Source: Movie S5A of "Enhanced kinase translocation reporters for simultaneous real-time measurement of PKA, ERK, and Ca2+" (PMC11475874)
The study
The authors build kinase translocation reporters, fluorescent proteins fused to a kinase sensor domain carrying nuclear import and export signals. Such sensors are designed so that phosphorylation by the kinase shifts them from nucleus to cytoplasm; the readout is the cytoplasm/nucleus intensity ratio.

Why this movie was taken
HEK293 cells stably co-express ePKA-KTR1.2/tdTomato, eERK-KTR1.2/emiRFP670 and ER-mTagBFP2. One channel is shown, in orange, probably the PKA reporter. EGF (activates the ERK pathway), forskolin (Fsk, activates adenylate cyclase and so PKA), VX11e (ERK inhibitor) and H89 (PKA inhibitor) are added in turn without removal, as labelled; additions are nominally at 3, 23, 50 and 75 min. Live widefield imaging, 20x objective, 37 °C, one frame per minute; clock 00:00:00 to 01:38:00 (h:min:s). Single panel, no scale bar visible in the frames supplied.

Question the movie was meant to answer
Does the reporter's distribution between nucleus and cytoplasm change after each addition, and if so in which direction and how fast?

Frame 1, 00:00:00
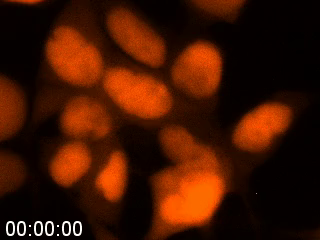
These HEK293 cells carry a sensor that turns kinase activity into location. The reporter is almost certainly the ERK reporter, eERK-KTR1.2, not the PKA reporter suggested by file order: in a companion movie of the same cells a second reporter leaves the nuclei after forskolin, and in another field the reporter displayed like this one stayed nuclear through 20 minutes of forskolin alone. It shuttles continuously through the nuclear pores, and its resting place reflects the balance between its import and export signals. When ERK phosphorylates the sensor domain, import should weaken and export gain, so the reporter moves into the cytoplasm; phosphatases reverse this once the kinase quiets. The additions test this logic: EGF drives Ras–Raf–MEK–ERK signalling, forskolin raises cAMP and so frees PKA, VX11e blocks ERK itself, and H89 blocks PKA.

Before any drug, ERK appears to be little active. In almost every cell the nucleus is a bright, filled oval, three to five times brighter than the faint cytoplasm around it, so import dominates. Nuclei differ in brightness, most likely because cells express different amounts of reporter, which is why the cytoplasm/nucleus ratio matters more than intensity. In the brightest cluster, cells overlap, and widefield blur makes their compartments hard to separate.

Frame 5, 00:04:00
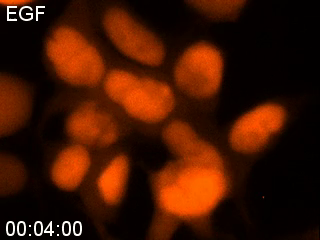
About a minute after EGF, the reporter has not clearly redistributed: in each separable cell the nucleus is still the filled, bright compartment and the cytoplasm only a faint haze. The baseline was equally steady over the first three minutes, so import still dominates and ERK remains little active towards the sensor. Such a lag is expected of an ERK reporter, because the signal must pass from the EGF receptor through Ras, Raf and MEK before ERK acts, and the reporter then needs time to cross the nuclear pores.

The cells themselves do change, abruptly at the first EGF-labelled frame. Nuclei move in different directions, the central one acquires a marked indentation, and the brightest cluster becomes more compact. Unequal displacements argue against a simple stage shift. EGF can remodel actin and contractility within a minute, probably tugging on nuclei, but fluid flow or refocusing during the addition could contribute.

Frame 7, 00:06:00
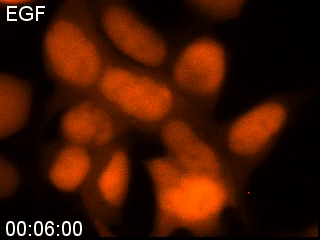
The first net export is now detectable, about two minutes after EGF appeared. Between 5 and 6 minutes separable nuclei such as the spindle-shaped and lower-left ones lose roughly a tenth of their brightness, while the cytoplasm beside them gains a similar fraction of its own much fainter signal. Flattening nuclei or a small focus change could add to the dimming, but opposite changes in the two compartments point to transport, and the second reporter in the same cells stays comparably sharp at this minute. ERK has therefore probably begun to phosphorylate the sensor, although nuclei remain by far the brighter compartment and a continued fall in contrast is needed to confirm it.

The cells also relax from the sudden deformation that followed EGF. The deeply indented central nucleus regains a nearly smooth oval outline, the notch in the spindle-shaped cell's nucleus fills out, and the bright cluster extends a wedge of cytoplasm, as if cells were spreading again. A brief actomyosin contraction that eases would do this, although recovery from the disturbance of adding liquid fits equally well.

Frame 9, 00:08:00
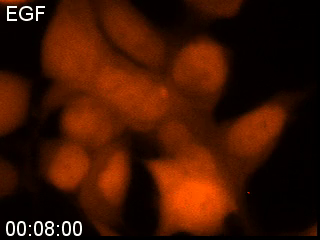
The reporter is now leaving the nuclei, so EGF has activated ERK strongly enough to shift the shuttling balance. By 7 minutes nuclei have dimmed and cytoplasm has gained signal. By 8 minutes the upper-left and central nuclei barely stand out from their cytoplasm, while the small nuclei at the lower left still do. Reporter now fills the cell bodies up to their borders, leaving a dark gap between two neighbours. Focus blur or flattening nuclei would not readily do this, so the small decline at 6 minutes was the start of the same export.

Phosphorylation presumably weakens import and favours export, and the delay of a few minutes reflects signalling time plus transport through nuclear pores. The cell-to-cell spread may come from differing ERK activation or reporter load, though cell thickness also affects the contrast.

This timing suits Ras–ERK signalling. The PKA reporter in the same cells is still strongly nuclear, which argues that the change belongs to this sensor's kinase and not to a general change in cell shape or nuclear transport.

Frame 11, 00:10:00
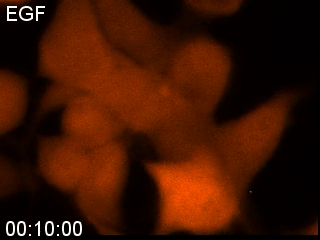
The export wave now reaches nearly every cell, about seven minutes after EGF, so ERK is still outpacing the phosphatases. The lower-left nuclei, which lagged at 8 minutes, are dimmer but distinct at 9 and merge with their brightening cytoplasm by 10, when the two compartments are equally bright. The central nucleus had already blended in a minute earlier. Cells therefore differ mainly in timing rather than in whether they respond, and the cytoplasmic gain argues against bleaching.

Even the brightest cell loses its nuclear peak, leaving nucleus and cytoplasm almost even, so its high reporter load has not prevented translocation. Some rounded bright regions persist, notably in the small mid-left cell, but no nucleus is yet clearly darker than its cytoplasm. Because widefield light adds cytoplasm above and below each nucleus, equal brightness may hide a nuclear concentration already below the cytoplasmic one.

A response this nearly uniform suggests that most cells carry enough EGF receptor to activate ERK.

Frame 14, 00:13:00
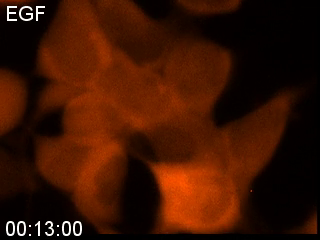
Net export has now inverted the starting pattern: about ten minutes after EGF, many nuclei hold visibly less reporter than the cytoplasm around them. At 11 minutes most cells are still nearly even. By 12 minutes rims of cytoplasm stand out in the upper-left and lower-left cells, and by 13 the wedge-shaped lower-left nucleus is a dark oval, about half as bright as the crescent of cytoplasm wrapping it. The central nuclei also appear as dim ovals. Even the small mid-left cell has lost its bright core.

Falling nuclear signal beside brighter cytoplasm fits continued ERK activity, presumably with import suppressed and export sustained, rather than simple equalisation by leakage. Out-of-focus cytoplasm above and below the nuclei probably makes the true depletion look milder.

The brightest cell is further behind, with only a faint dim oval, and the rounded cell at the left edge remains filled; greater thickness could hide exclusion there.

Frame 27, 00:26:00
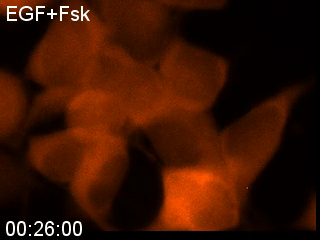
EGF keeps ERK active: over the next several minutes net export deepens into clear nuclear exclusion, then nearly levels off between about 17 and 22 minutes, when the lower-left nuclei are a third to a half as bright as their cytoplasm. Export and import now probably balance at a new set point. The spindle-shaped cell at the cluster's edge gains a distinct dark nucleus, and the central and lower-left nuclei sharpen. Even the brightest cell, which had lagged, shows a dim oval nucleus by 17 minutes, so its high reporter load delayed or masked exclusion rather than preventing it.

Forskolin, present by 24 minutes, brings no further export by 26. It is acting, because the PKA reporter in the same cells is losing its nuclear signal by then, so this sensor does not simply follow PKA. Instead, contrast softens, most visibly in the upper-left and central cells. Much of that softening appears in the first forskolin frame, together with a change in cell shape, so defocus or altered thickness probably explains that step; the lower-left nuclei barely change. PKA restraining Raf could cause slight re-entry, and a continued refilling of nuclei would favour it or a fading EGF signal.

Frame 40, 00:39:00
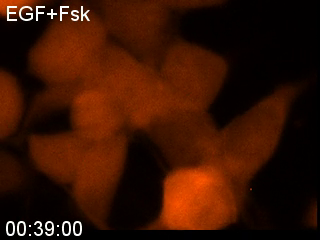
The reporter is now returning to the nuclei while EGF and forskolin are both still present, so ERK is losing ground to phosphatases. The lower-left nuclei stay distinctly dark until about 30 minutes, at half the brightness of their cytoplasm, fade by 32 to 35, and are nearly even with it by 39. The spindle-shaped cell follows, while the upper-left and small mid-left cells regain broad, rounded bright regions, probably nuclei refilling. The dim central nucleus stays darker than its surroundings, so this cell lags. Some blur contributes, but outer cell borders remain clear where nuclear contrast disappears, favouring real re-entry.

PKA can be the brake: cAMP-raising agents have been reported to make PKA phosphorylate Raf-1, prevent its activation by Ras and lower ERK activity (PMC2374321). Natural decline of the EGF signal, through receptor internalisation, negative feedback or induced phosphatases, fits equally well, and EGF tends to give transient ERK activity in PC-12 cells (PMC4670727). A sister movie with forskolin given before EGF shows milder export than here, which suits a PKA brake, but there the reporter re-entered nuclei even after H89 was added. Without an EGF-only comparison, the timing cannot separate the two.

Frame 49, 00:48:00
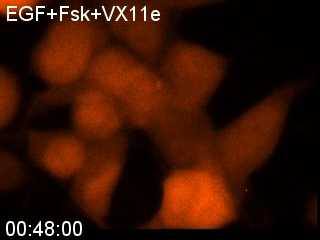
Re-entry was already carrying reporter back into the nuclei before ERK was blocked, and VX11e speeds it in most cells, not all. From 39 to 43 minutes the lower-left nuclei keep filling at an unchanged pace and become as bright as their cytoplasm just before the drug. In the first VX11e-labelled frame, at 44 minutes, they step ahead of it, but cell shape changes in the same frame, and their ratio afterwards rises no faster than before, about 6% per minute. The dim central nucleus is the clearest test: it was stalled below its cytoplasm, passes parity by 45 minutes and gains about 6% per minute. The central, upper-right, mid-left and spindle-shaped cells also refill about twice as fast or more. With ERK blocked, phosphatases can presumably strip the remaining phosphates from the sensor, restoring import.

The acceleration suggests that some ERK activity had persisted in those cells, whereas in the lower-left pair ERK may already have been largely off. The label appears before the nominal 50-minute addition, but it coincides with an abrupt shift of the cells, so the drug probably arrived then. Opposite changes in neighbouring compartments favour real transport.

By 48 minutes the lower-left, upper-left and mid-left nuclei are distinct ovals in dimming cytoplasm. The brightest cell has lost its dim oval without yet showing a bright nucleus.

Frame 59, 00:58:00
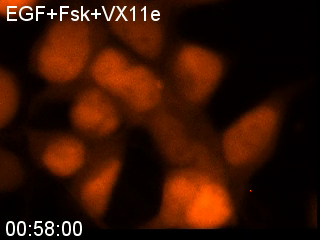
Net import now prevails in nearly every cell, including those that lagged at 48 minutes, so the sensor is probably largely dephosphorylated. The spindle-shaped cell progresses visibly from 50 to 53 minutes, its reporter gathering into a bright oval nucleus while its tapering cytoplasm fades. The central nucleus sharpens over the same minutes, and the brightest region resolves into an intense rounded nucleus beside a dimmer area. Even the dim central cell gains a faint elongated nucleus by 55 to 58 minutes. Better focus could sharpen edges, but cytoplasm dimming as nuclei brighten indicates transport.

The earlier unevenness was therefore mostly delay or optical overlap, not resistance to VX11e. Cells probably differ in how fast phosphatases and import clear their reporter, and in how much ERK activity remained when the drug arrived.

The pattern again resembles the pre-EGF state with EGF and forskolin still present, so ERK activity is needed to keep the reporter cytoplasmic and active PKA does not substitute. Recovery is not yet complete: the lower-left nuclei are about 2.5 to 2.8 times as bright as their cytoplasm, against 3.3 to 3.8 before EGF.

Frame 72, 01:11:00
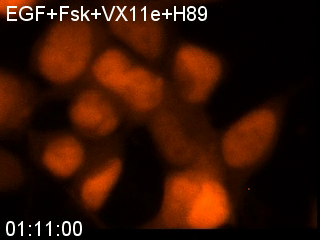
The reporter completes its return to an import-dominated distribution, so ERK is probably nearly silent and phosphatases keep the sensor dephosphorylated. From 58 to 67 minutes, with EGF and forskolin still present, the lower-left and spindle-shaped cells go on concentrating reporter in their nuclei while their cytoplasm fades; the lower-left nuclei rise from about 2.6 to over 3 times their cytoplasm, close to the pre-EGF contrast. The central nucleus has already levelled off. VX11e's block thus holds without visible rebound.

H89, labelled by 69 minutes, ahead of its nominal time, brings no general redistribution by 71. The label coincides with a small abrupt shift of the cells, so the drug was probably added then. The wedge-shaped lower-left nucleus tightens a little, more like a shape or focus change than new import. PKA block is not expected to move an ERK sensor while ERK itself is inhibited, so this stillness is consistent with the design.

One cell at the left edge is an exception: between 67 and 69 minutes its compact signal becomes dimmer and spreads into a broad haze. Nuclear envelope breakdown on entering mitosis could release reporter this quickly, but cell movement or local defocus during the addition is at least as likely.

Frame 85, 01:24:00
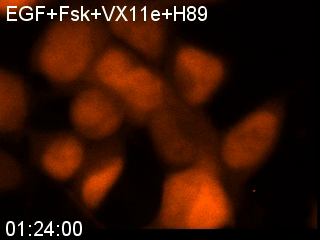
The reporter stays import-dominated, so ERK remains quiet at least 15 minutes after H89 appeared. The lower-left and spindle-shaped cells keep filled nuclei in faint cytoplasm, with only a slight loss of nuclear contrast in the lower-left and central cells. H89 is active over the same minutes, because the PKA reporter in the same cells moves back towards their nuclei. If PKA had been restraining Raf, H89 could relieve that upstream, but VX11e would still stop ERK from phosphorylating the sensor. This silence therefore shows that ERK stays blocked without testing whether PKA caused the earlier decline under forskolin.

Small changes are local. The mid-left cell gradually becomes rounder and its bright core blends into its surroundings, while the brightest nucleus contrasts less with the area beside it. Rounding, overlap or slight defocus explains this better than renewed export, since neighbouring nuclei do not empty.

The left-edge cell stays diffuse but draws in to a clearer border and shows no sign of division, so a shape or focus change is likelier than mitosis.

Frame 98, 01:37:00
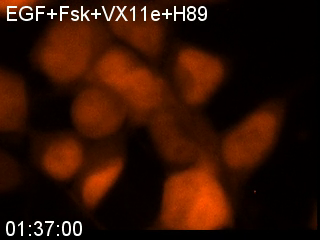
The reporter's shuttling stays import-dominated, in the cells whose compartments can be separated, to nearly the end of the movie, so ERK probably remains silenced. The lower-left cells keep bright nuclei in faint cytoplasm, two to three times as bright even on the side where light from their neighbours adds most. Their contrast eases by about a tenth, and the spindle-shaped cell's nucleus softens slightly but does not empty; slight defocus, thickening or bleaching fits this better than renewed kinase activity.

The mid-left cell continues its slow, local change: its core fades until the rounded cell looks almost uniform. Thickening as it rounds could hide nuclear contrast under widefield blur. Stress or early mitosis is possible, but no dividing chromosomes or daughter cells appear. Local export is not excluded, though its neighbours show none.

PKA inhibition has thus not rekindled ERK signalling to the sensor nearly half an hour after H89, which is what an ERK block downstream of any PKA brake on Raf should give.

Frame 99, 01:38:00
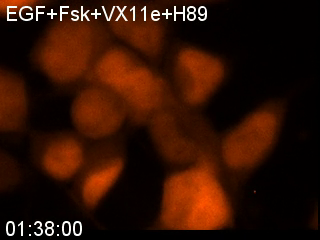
The reporter's distribution does not visibly change in this last minute, so import and export remain balanced and ERK activity shows no rebound. The lower-left nuclei are still far brighter than their cytoplasm, the rounded mid-left cell stays nearly uniform without dividing, and the brightest cell keeps its uneven glow.

Since a one-minute frame interval was enough to follow both the export after EGF and the re-entry around VX11e, this stillness is probably a genuine steady state, with ERK blocked and phosphatases keeping the sensor unphosphorylated. The conclusion applies to cells whose nucleus and cytoplasm can be told apart; the mid-left and brightest cells no longer allow it. H89's effect on PKA cannot be read here, because this sensor reports ERK and ERK is already inhibited.

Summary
These HEK293 cells report kinase activity through a protein that shuttles across the nuclear pores. Phosphorylation should weaken its import and favour export, and phosphatases should reverse this. The reporter shown is almost certainly the ERK reporter (S5B), not the PKA reporter assigned from file order: in a companion movie of the same cells another reporter leaves the nuclei after forskolin and returns after H89, and in another field the reporter displayed like this one ignored forskolin alone. At 0–3 min the reporter filled the nuclei, so ERK was little active. EGF, labelled by 4 min, was followed by first export at 6 min and clear export at 7–8 min. Most cells were nearly even by 10–11 min, and many nuclei were darker than their cytoplasm by 13 min. Exclusion levelled off around 17–22 min. After forskolin (by 24 min) export did not increase. Nuclei instead refilled slowly, and the lower-left cells reached even brightness by 42–43 min, just before VX11e. With VX11e (44 min) refilling sped up in most other cells, and separable cells were import-dominated by 58 min, though the lower-left nuclei kept gaining contrast until about 71 min. H89 (by 69 min) brought no general shift through 98 min, although a few cells blurred or rounded.

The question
The movie answers it partly. Direction is clear for EGF: the reporter moves outward, starting about 2 min after the label, reaching evenness after about 6–7 min and exclusion by about 10 min (0, 6, 10 and 13 min). In the lower-left cells the nucleus/cytoplasm brightness ratio falls from about 3.5 to 0.3–0.45. Forskolin is followed by slow inward movement (26 to 43 min), but its cause is unresolved because EGF signalling may simply have been fading. VX11e is followed by inward movement. The stalled dim central cell starts to refill with it and several others go about twice as fast or more, but the lower-left pair continues at the pace it already had, so its return cannot be credited to the drug alone. H89 gives no clear shift (71 to 98 min), as expected with ERK already blocked, although the companion PKA reporter shows that H89 was active. Ratios are approximate, because widefield blur and overlap mix the compartments and hide several cells.

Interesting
1. Nuclei refilled under EGF plus forskolin before ERK was blocked. PKA may restrain Raf-1, or receptor internalisation, feedback and induced phosphatases may end the EGF response. In a sister movie with forskolin given first, EGF drove the reporter only to about even brightness, which suits a PKA brake, yet re-entry went on after H89, which suits fading EGF signalling. I am confident of the re-entry but not of its cause. EGF alone, and EGF with forskolin after H89 pretreatment, would separate these.

2. Cells differed in how VX11e changed them. The dim central nucleus was stalled until the drug, whereas the lower-left pair was already refilling and did not speed up. ERK activity may have ended earlier in some cells than in others. I am moderately sure, because the cells also changed shape when the drug was added. A vehicle control and confocal ratios with a nuclear marker would test it.

3. The central nucleus became indented in the first EGF frame and smoothed by 6 min, as export began. A brief actomyosin contraction is possible, but fluid addition fits equally well, so my confidence is low. A vehicle-only addition and a myosin inhibitor would distinguish them.

